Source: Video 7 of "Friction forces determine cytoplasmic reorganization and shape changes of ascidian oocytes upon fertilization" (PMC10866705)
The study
The authors film dechorionated oocytes of the ascidian Phallusia mammillata before and after adding sperm, and ask how the actin cortex and the material just beneath it relate to changes in cell shape and internal organization.

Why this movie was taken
It follows two layers in one untreated oocyte. Left, green: Utrophin-Venus, from injected mRNA, marks actin. Right, blue: MitoTracker Deep Red marks mitochondria and so the myoplasm, a mitochondria-rich layer under the cortex. Both panels are confocal central sections. The animal pole appears to be at the top and the vegetal pole at the bottom. One frame every 16 s. Early frames are labelled "Unfert." (unfertilized); later ones carry a clock, apparently minutes:seconds after fertilization, reaching 14:56. Printed stage labels use "CP", for contraction pole, a region at the vegetal pole. Scale bar 30 µm. The thin outer line in the blue panel is not explained in the paper.

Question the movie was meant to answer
Do the distribution and shape of the actin cortex and the myoplasm change after fertilization, and if so where and when, and do the two layers behave alike?

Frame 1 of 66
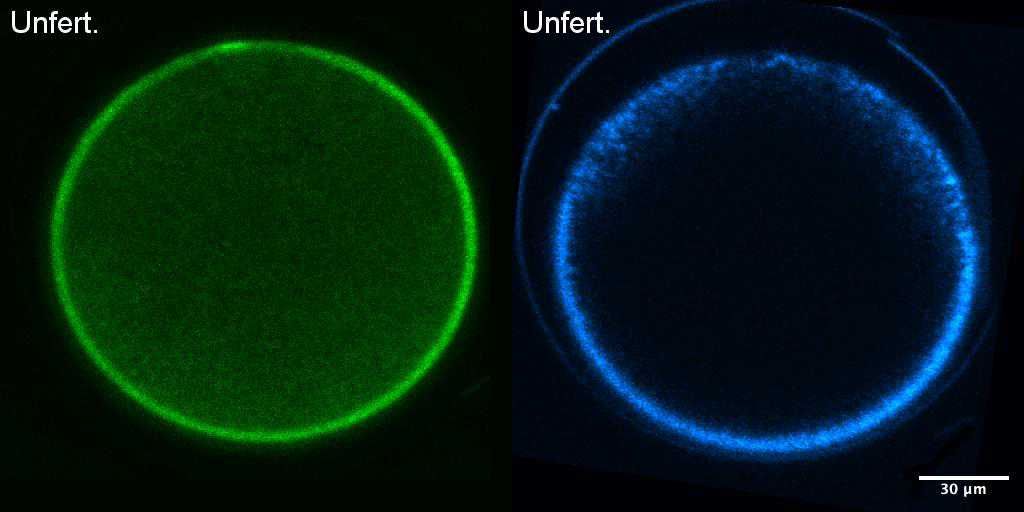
This oocyte is waiting, arrested before sperm entry, with two concentric layers that have yet to be rearranged. The outer layer is the actin cortex, a thin contractile meshwork under the plasma membrane that myosin can put under tension. Beneath it lies the myoplasm, packed with mitochondria and, in ascidians, later inherited largely by the tail muscle lineage. Other work shows that ascidian eggs arrest in metaphase of meiosis I, and that sperm entry triggers a calcium wave and an actomyosin contraction that carries cortex and myoplasm toward the vegetal pole, where the contraction pole forms. The experiment asks whether the two layers then move and deform together, or whether the myoplasm responds in its own way.

For now the cell is nearly round, and Utrophin-Venus marks a continuous cortex of similar strength all the way around, so no region is obviously contracting. A short stretch at the animal pole is slightly brighter, perhaps actin over the meiotic spindle, which is not labelled. The myoplasm is already polarized: its mitochondria form a compact, smooth band around the vegetal half, but toward the animal pole they become sparse and ragged, spreading into the cytoplasm. The animal–vegetal axis therefore exists in the myoplasm before fertilization, while the actin layer barely shows it.

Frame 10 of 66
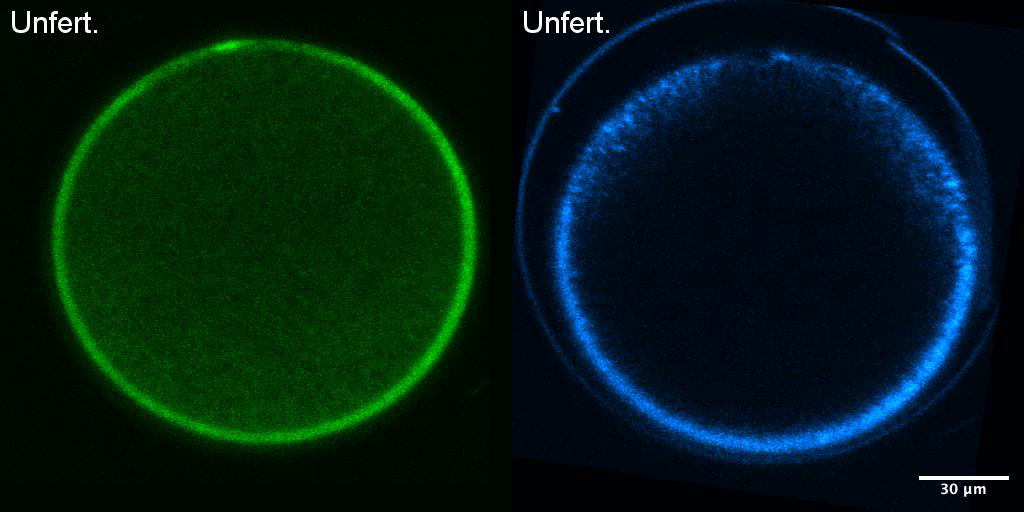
The oocyte holds its arrested state: over about two and a half minutes, neither layer visibly reorganizes and the cell keeps its nearly round outline. The Utrophin-Venus-labelled cortex stays even around the circumference, so any myosin tension in it is probably balanced, with no region pulling harder than its neighbours. Actin filaments in such cortices usually turn over within tens of seconds, so this steadiness probably reflects ongoing renewal rather than a frozen shell, though turnover cannot be seen here.

The small actin-rich stretch at the animal pole persists in the same place, so it is a stable local specialization rather than a passing fluctuation; a link to the meiotic spindle remains a guess. The myoplasm likewise keeps its compact vegetal band and ragged animal edge, with no net drift of mitochondria toward either pole. This stable period is the baseline: later directed movement or buckling would stand out against it.

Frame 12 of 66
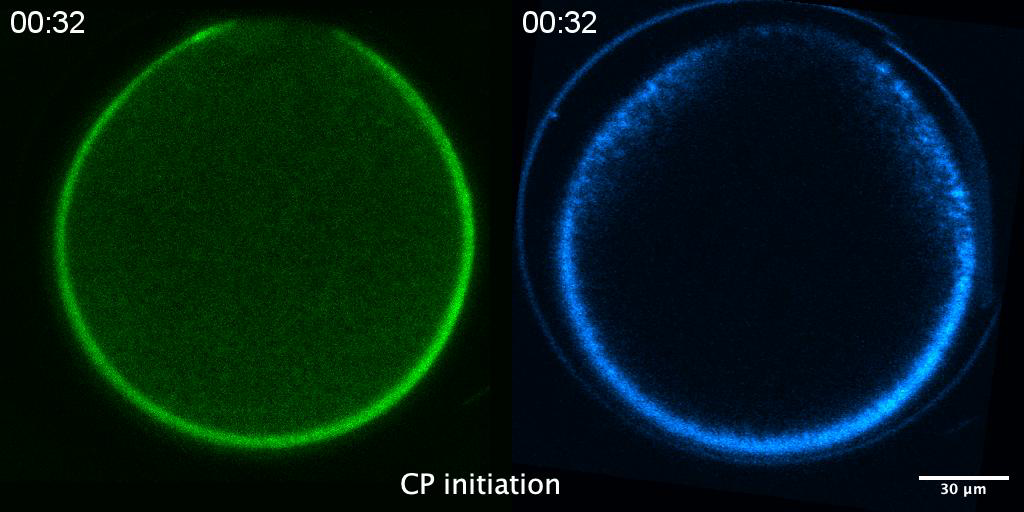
Fertilization has broken the balance in the cortex: within 32 s the oocyte begins to contract everywhere except at its animal pole. Utrophin-Venus first dims there slightly at 00:16, then nearly disappears across a cap by 00:32, while the flanks and vegetal half keep a continuous actin layer. The cell lengthens toward the animal pole and narrows slightly, and its flanks flatten toward the cap.

Probably the sperm-triggered calcium rise activates myosin, the contracting cortex pulls away from a weak animal region, and internal pressure pushes cytoplasm out there. The actin-rich patch now lies at the cap's margin, which fits an opening beside it, but local actin disassembly could contribute.

The myoplasm follows the shape change: animal mitochondria thin to a faint arc, and clusters on the flanks stay close under the cortex. Its vegetal band remains smooth, so despite the "CP initiation" label, no distinct contraction pole is visible yet.

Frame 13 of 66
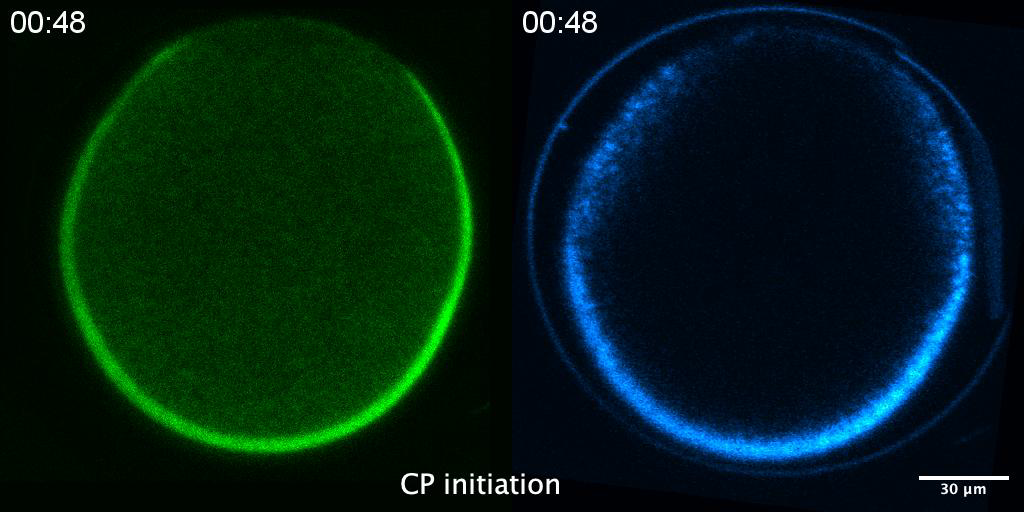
The cortex is now pulling away from the animal pole and moving toward the vegetal side. In 16 s the actin-poor cap has widened in both directions, further on the side away from the earlier actin patch. On the other side a slightly brighter stretch at the cap's margin, probably that same patch dimmed, has moved roughly 17 µm away from the pole, about 1 µm per second. Only a faint Utrophin-Venus line spans the rounded cap. Signal grades upward through the flanks to its strongest level around the vegetal half, giving the oocyte a more ovoid shape. The displaced patch favours a cortical flow carrying filaments vegetally, as known from other work on ascidian eggs, probably driven by myosin. Actin loss at the animal side and assembly at the vegetal side could add to the gradient.

The myoplasm is also becoming more polarized. Its compact vegetal band looks brighter and somewhat thicker, and now ends abruptly near the equator, where looser mitochondria spread inward. The looser mitochondria are not left behind: those on the animal flanks slide vegetally by several micrometres, further than mitochondria within the band. Such convergence fits drag by a cortex that moves fastest far from the vegetal pole. Both layers remain smooth vegetally, with neither folds nor a distinct contraction pole.

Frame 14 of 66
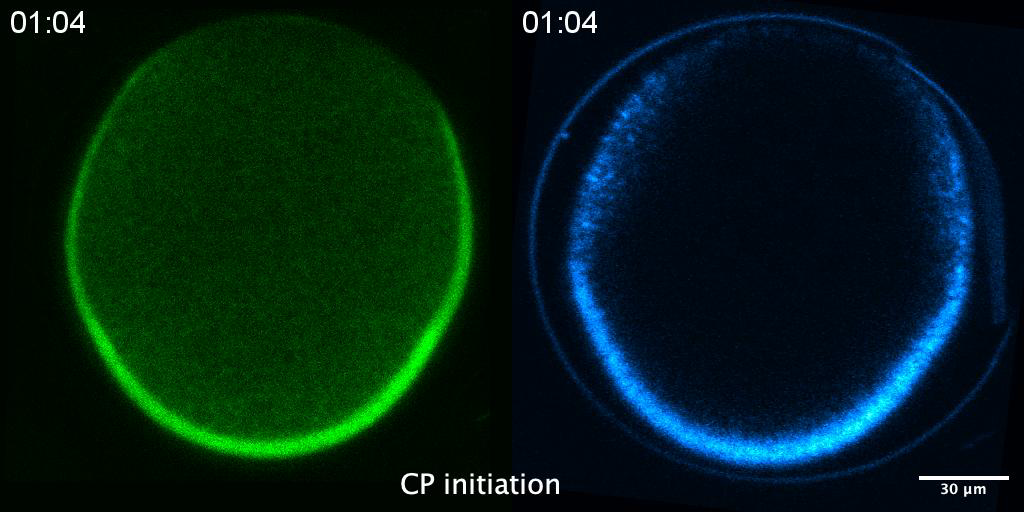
The contraction is now concentrating in the vegetal half. Utrophin-Venus weakens along the flanks and strengthens around the vegetal third, where the actin layer looks thicker. The vegetal flanks straighten and taper below a shoulder near the equator, while the animal side stays broadly rounded. The oocyte is becoming pear-shaped, probably because a stiffer, tenser vegetal cortex squeezes cytoplasm toward the more yielding animal side. The interior Utrophin-Venus signal beneath the vegetal cortex also rises slightly, perhaps from probe released as filaments disassemble, so flow need not explain all the cortical loss.

The compact myoplasm follows the cortex. Its edge slips a few micrometres vegetally, close to where strong actin begins, and the band thickens and brightens toward the pole. This fits mitochondria being carried with the cortex and packed into a shrinking area. The looser mitochondria on the flanks slide vegetally too, by about 3 to 5 µm in these 16 s, so the whole layer is converging rather than only its dense part. The vegetal myoplasm thickens without folding, so compression has not yet produced visible buckling.

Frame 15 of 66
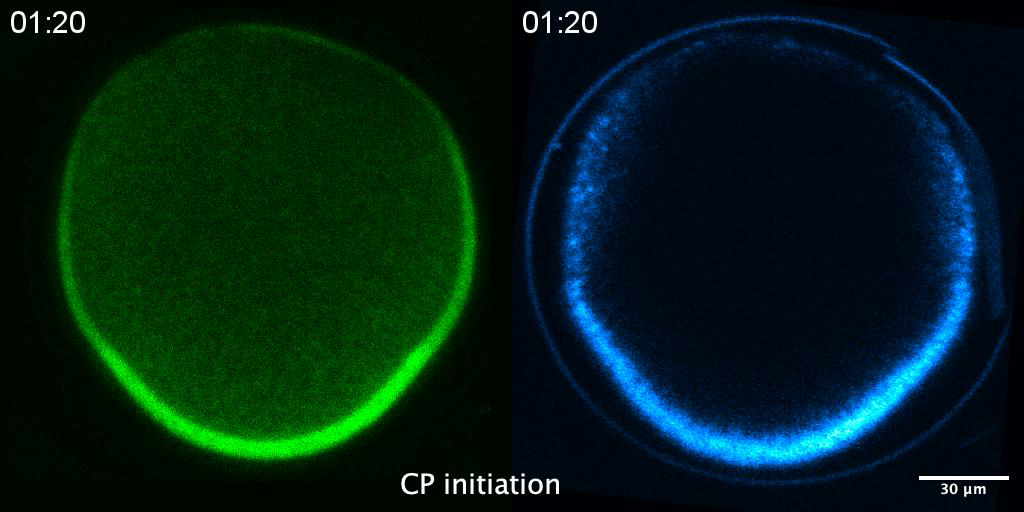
The contracting cortex keeps shrinking toward the vegetal pole, and more of the animal half is now giving way under pressure. Utrophin-Venus weakens further on the flanks, and the strong actin zone now begins well below the equator, where the outline turns sharply into straight, converging vegetal flanks. The animal half rounds out sideways while its cap settles a few micrometres, so the oocyte becomes shorter and slightly wider. Probably the flanks lose tension as actin retracts or disassembles, letting displaced cytoplasm spread across a broad dome instead of lengthening a narrow cap.

The compact myoplasm's edge slides about another 6 µm vegetally, but less far than the strong actin appears to retreat, leaving some dense mitochondria beneath weaker cortex. This suggests imperfect coupling between the layers, although local actin loss could also separate the edges. Loose mitochondria follow the rounded animal flanks outward. The vegetal myoplasm remains thick and unfolded, with no distinct contraction pole yet.

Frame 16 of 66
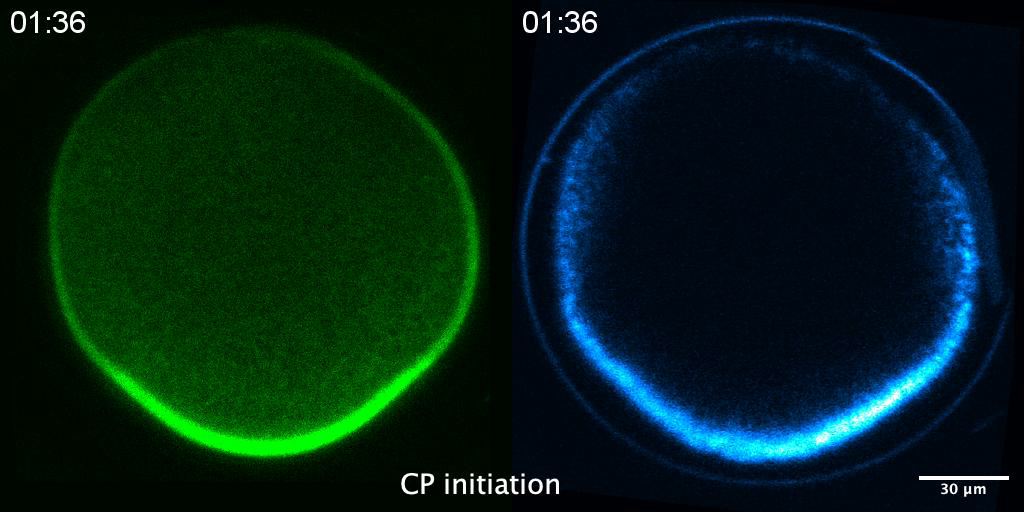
The contracting actin zone keeps shrinking around the vegetal pole, and displaced cytoplasm now spreads the oocyte sideways. In 16 s its strong Utrophin-Venus edge retreats roughly another 5 µm and the vegetal actin brightens, while the flanks and animal cap fade further. The cell widens by about 4 µm with little change in height, and the vegetal flanks meet its broad middle at a sharper shoulder. Probably the tense vegetal cortex draws inward like a closing purse, while the weaker cortex above it bulges.

The compact myoplasm follows, its edge slipping vegetally a few micrometres and its mitochondria packing more brightly near the pole, but dense mitochondria still extend up beyond the strong actin. The looser mitochondria keep sliding from the animal shoulders toward the equator, another 5 µm or so; cortical drag or the cytoplasmic displacement could move them. The myoplasm bends at the shoulder with the cell outline but stays smooth at the pole, so there is still no buckling.

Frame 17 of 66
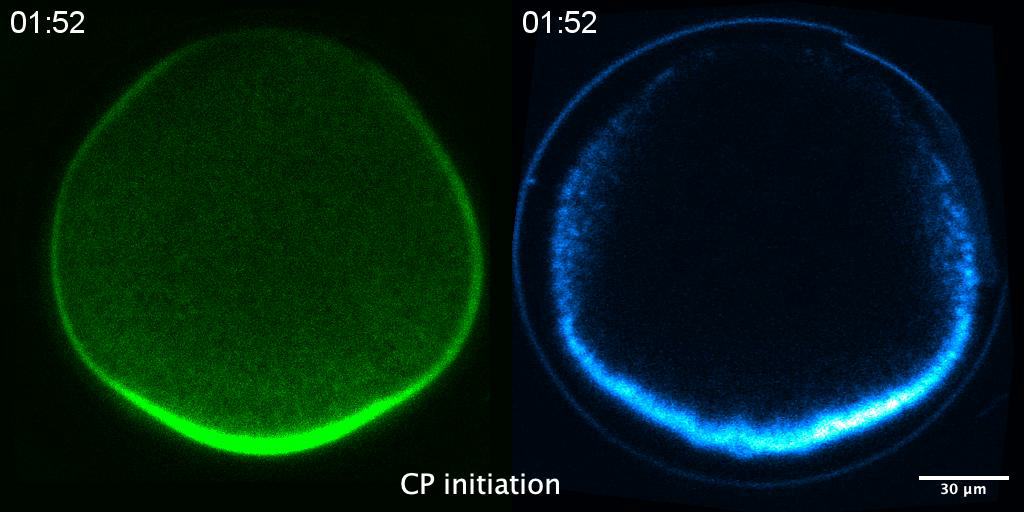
The contracting cortex has drawn in enough to begin outlining the contraction pole. The strong Utrophin-Venus edge retreats several more micrometres vegetally, and the outline just outside the brightest actin becomes nearly straight, so the vegetal cap begins to stand apart from the broad flanks. Probably tension is now concentrated in this small cap and its rim, pulling the neighbouring surface inward, while softer cortex bulges above. The oocyte no longer widens; instead its broadest level drops by several micrometres and its animal shoulders narrow, so cytoplasm is being redistributed toward the vegetal side. The animal half is therefore not simply inflating; it may still carry some tension.

The compact myoplasm's edge slips about 5 µm vegetally, and the looser mitochondria move down the flanks with it, thinning further at the animal side. Dense myoplasm still extends beyond the strong actin. Near the vegetal pole, the mitochondrial band's surface becomes slightly uneven while the actin stays smooth. This may be an early sign of buckling under compression, but patchy mitochondrial packing could look the same.

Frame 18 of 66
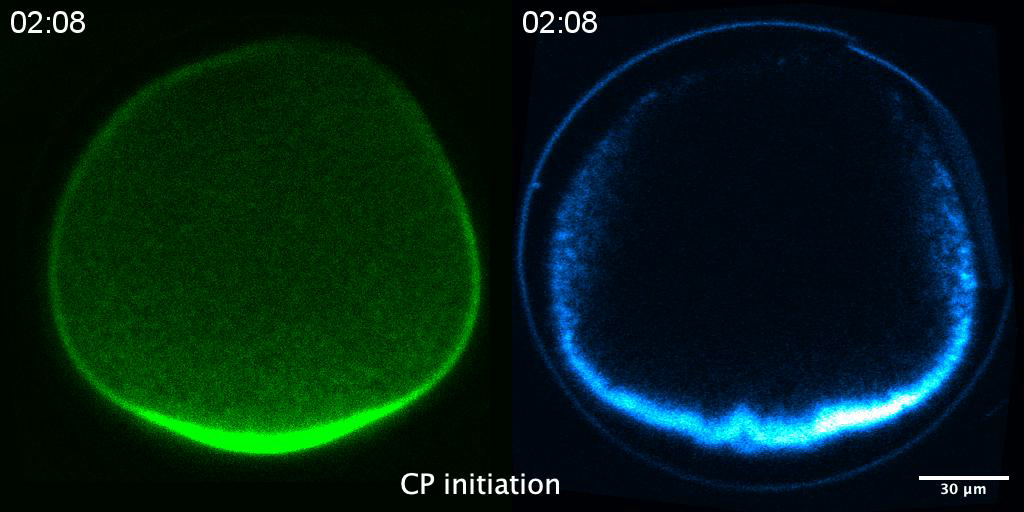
The myoplasm is now buckling at the vegetal pole while the cortex outside it stays smooth, so the two layers no longer deform alike. The slight unevenness at 01:52 has grown within 16 s into a sharp inward fold several micrometres high. The brightest mitochondria bend into a chevron over a dimmer wedge, and smaller steps appear to either side. That bending of the whole band favours buckling over patchy packing. Probably the shrinking cortex compresses the attached myoplasm lengthwise until this elastic layer relieves the stress by folding into the softer cytoplasm; the dim wedge suggests partial detachment, though some mitochondria remain beneath.

Utrophin-Venus still forms a thick, convex vegetal cap, whose strong zone shortens slightly. The animal apex settles about 3 µm and shifts to one side as one flank straightens, while the vegetal shoulders fill out. Cytoplasm therefore keeps moving vegetally around the cap, and the animal surface is deforming unevenly, perhaps because its remaining tension is uneven.

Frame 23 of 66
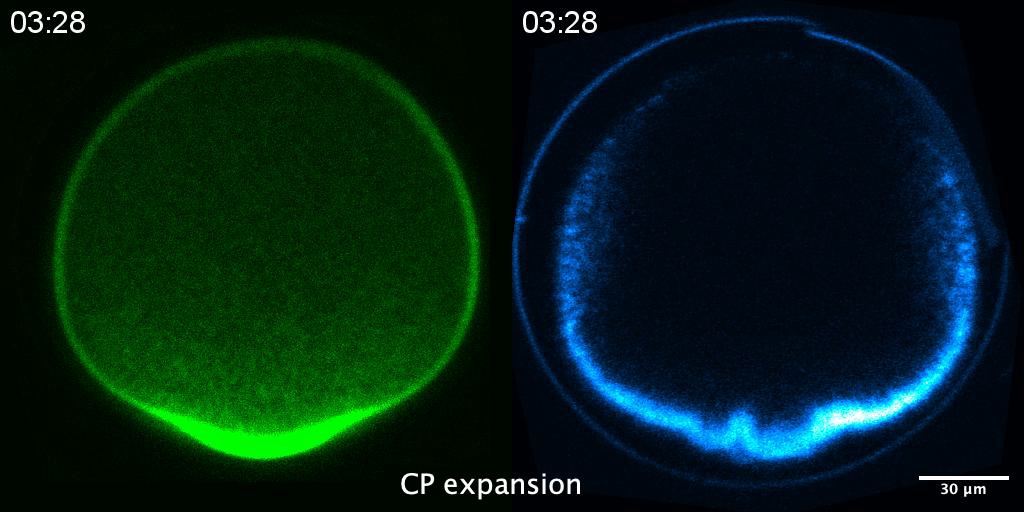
The oocyte finishes its fast, flow-like contraction, then begins to recoil while the contraction pole takes shape. Until 02:40 the animal apex keeps settling, by about another 4 µm, and the cell becomes clearly wider than tall. It then reverses, and by 03:28 is about 6 µm taller and 4 µm narrower than at 02:40. The strong Utrophin-Venus zone stops shrinking by about 02:24 but keeps thickening, and from about 02:56 the surface on either side turns slightly concave, so a bulge stands out. Probably the small cap and its rim remain tense while the surrounding cortex relaxes. The animal side fits this: its tilted apex rounds up early and a continuous actin line begins to return, perhaps by reassembly or by backflow as tension falls.

The myoplasm stops sliding vegetally by about 02:24, when its mitochondria are most concentrated, and the flank mitochondria then hold their place or creep back a micrometre or two. Its main fold grows to about 6 µm by 02:40 to 02:56, then persists in nearly the same place, with hollows and a step beside it. This persistence supports buckling over a packing fluctuation. As the bulge sharpens, myoplasm beside the fold dips into it, while the outer actin surface stays smooth. The buckled layer may help push the cap outward, but cortical tension alone could also shape it.

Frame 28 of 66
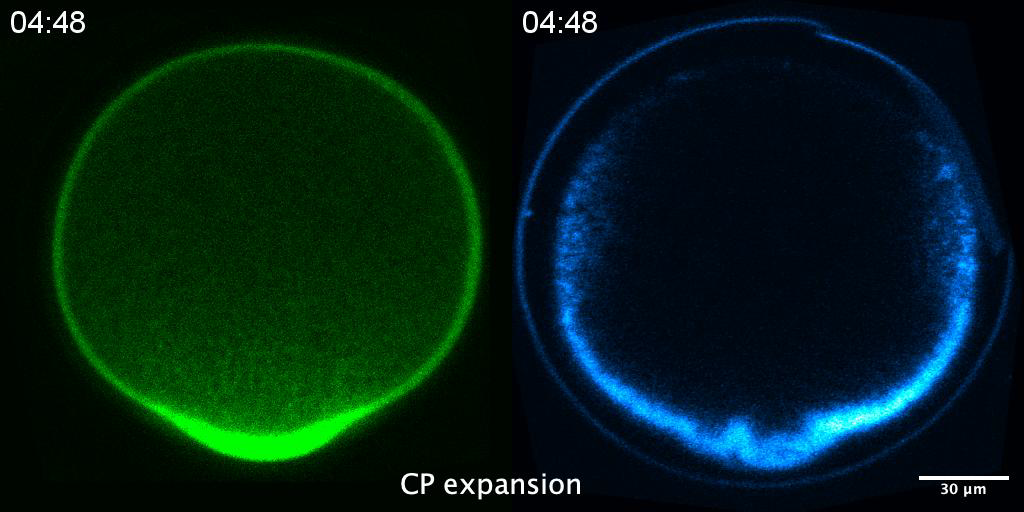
The oocyte has settled into slow relaxation around a contraction pole that holds its form. The vegetal shoulders lose their fullness and straighten into flanks that taper toward the bulge, while the animal half broadens into a more even dome. Cytoplasm is probably returning toward the animal side as cortical tension evens out. The animal actin line becomes crisper and more uniform, which fits cortex rebuilding there, but its Utrophin-Venus signal stays far below the thick vegetal cap.

The buckled myoplasm is not springing flat: its main fold keeps its place and roughly its height for 80 s. Around it the layer does remodel a little. Mitochondria thicken within the bulge beside the fold, and the brightest patch on the adjoining flank fades into a more even band, perhaps as crowded mitochondria spread out. The fold's persistence suggests that the vegetal cortex still confines the layer, or that the myoplasm has partly set in its folded shape. The actin surface over it remains smooth.

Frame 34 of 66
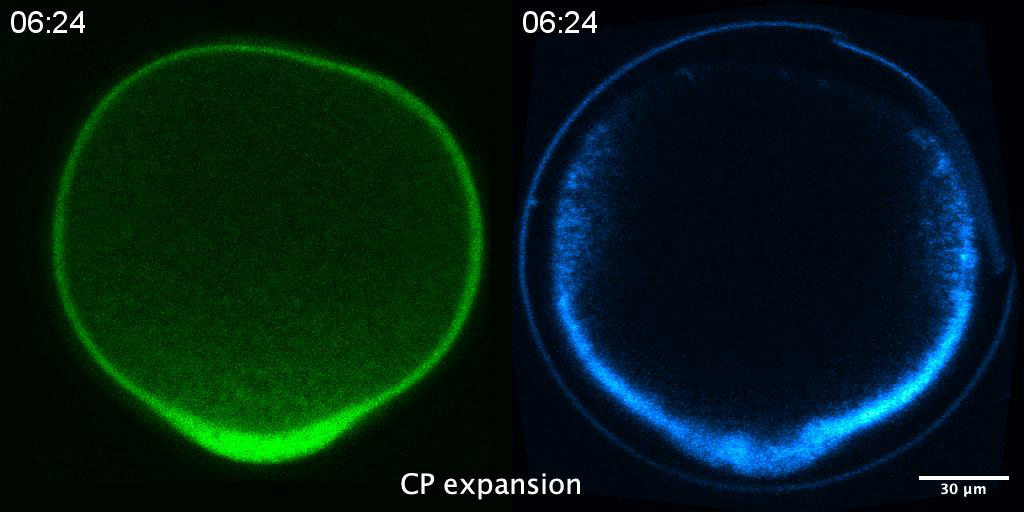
The inward folds of the myoplasm are now resolving while the contraction pole keeps its bulge. The main fold keeps its height until about 05:20 to 05:36, then drops quickly by 05:52 and is a low mound by 06:24; the hollow on one side of it disappears, and the neighbouring step softens. The other hollow remains and lines the bulge, so several small folds are giving way to one broader outward bend. Over the same period the vegetal tip moves outward by a micrometre at most and the bulge does not shrink, so tall inward folds are not needed to maintain it. Flank mitochondria also creep back about 4 µm toward the animal pole, as if the compressed layer were expanding. From about 05:36 Utrophin-Venus fades in the vegetal cap, though it remains much stronger there than elsewhere. Probably lower cortical compression lets the myoplasm expand into fewer, larger bends, and the outward bend may help hold the bulge; mitochondria filling the hollows could also contribute.

The animal side is deforming again: from about 05:20 one shoulder flattens, becoming almost straight by 06:24, and the apex tilts to the other side. A local rise in cortical tension could do this, perhaps linked to meiosis, but no polar body is visible.

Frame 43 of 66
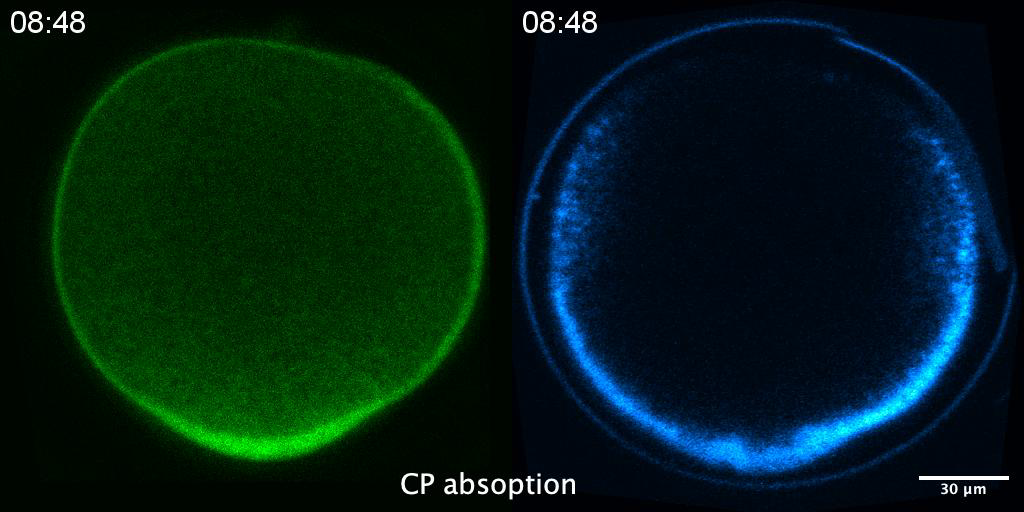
The oocyte is now reabsorbing its contraction pole as the vegetal cortex loses actin. The bulge stays at its fullest until about 07:28; afterwards its tip retreats by roughly 1 µm, it broadens, and the hollows beside it fill, one side before the other. The Utrophin-Venus cap thins and dims steadily throughout. The flank and animal cortex also dim after about 07:44 although the interior signal rises slightly, so filament disassembly releasing probe is more likely than bleaching alone. Lower tension probably lets internal pressure round the cell out again.

The myoplasm follows this rounding only partly. Its band smooths along the flanks and its mitochondria continue to spread slowly back from the vegetal pole, but a low mound and neighbouring step persist there. Its unevenness therefore outlasts part of the flattening of the cortex, perhaps because crowded mitochondria spread slowly.

At the animal side, the flattened shoulder becomes a hollow about 2 µm deep by 08:16, then begins to fill, leaving roughly half its depth at 08:48. By then a faint haze appears just outside the cortex nearby. This could be a first polar body out of focus, which would fit a meiotic contraction, but it is not resolved.

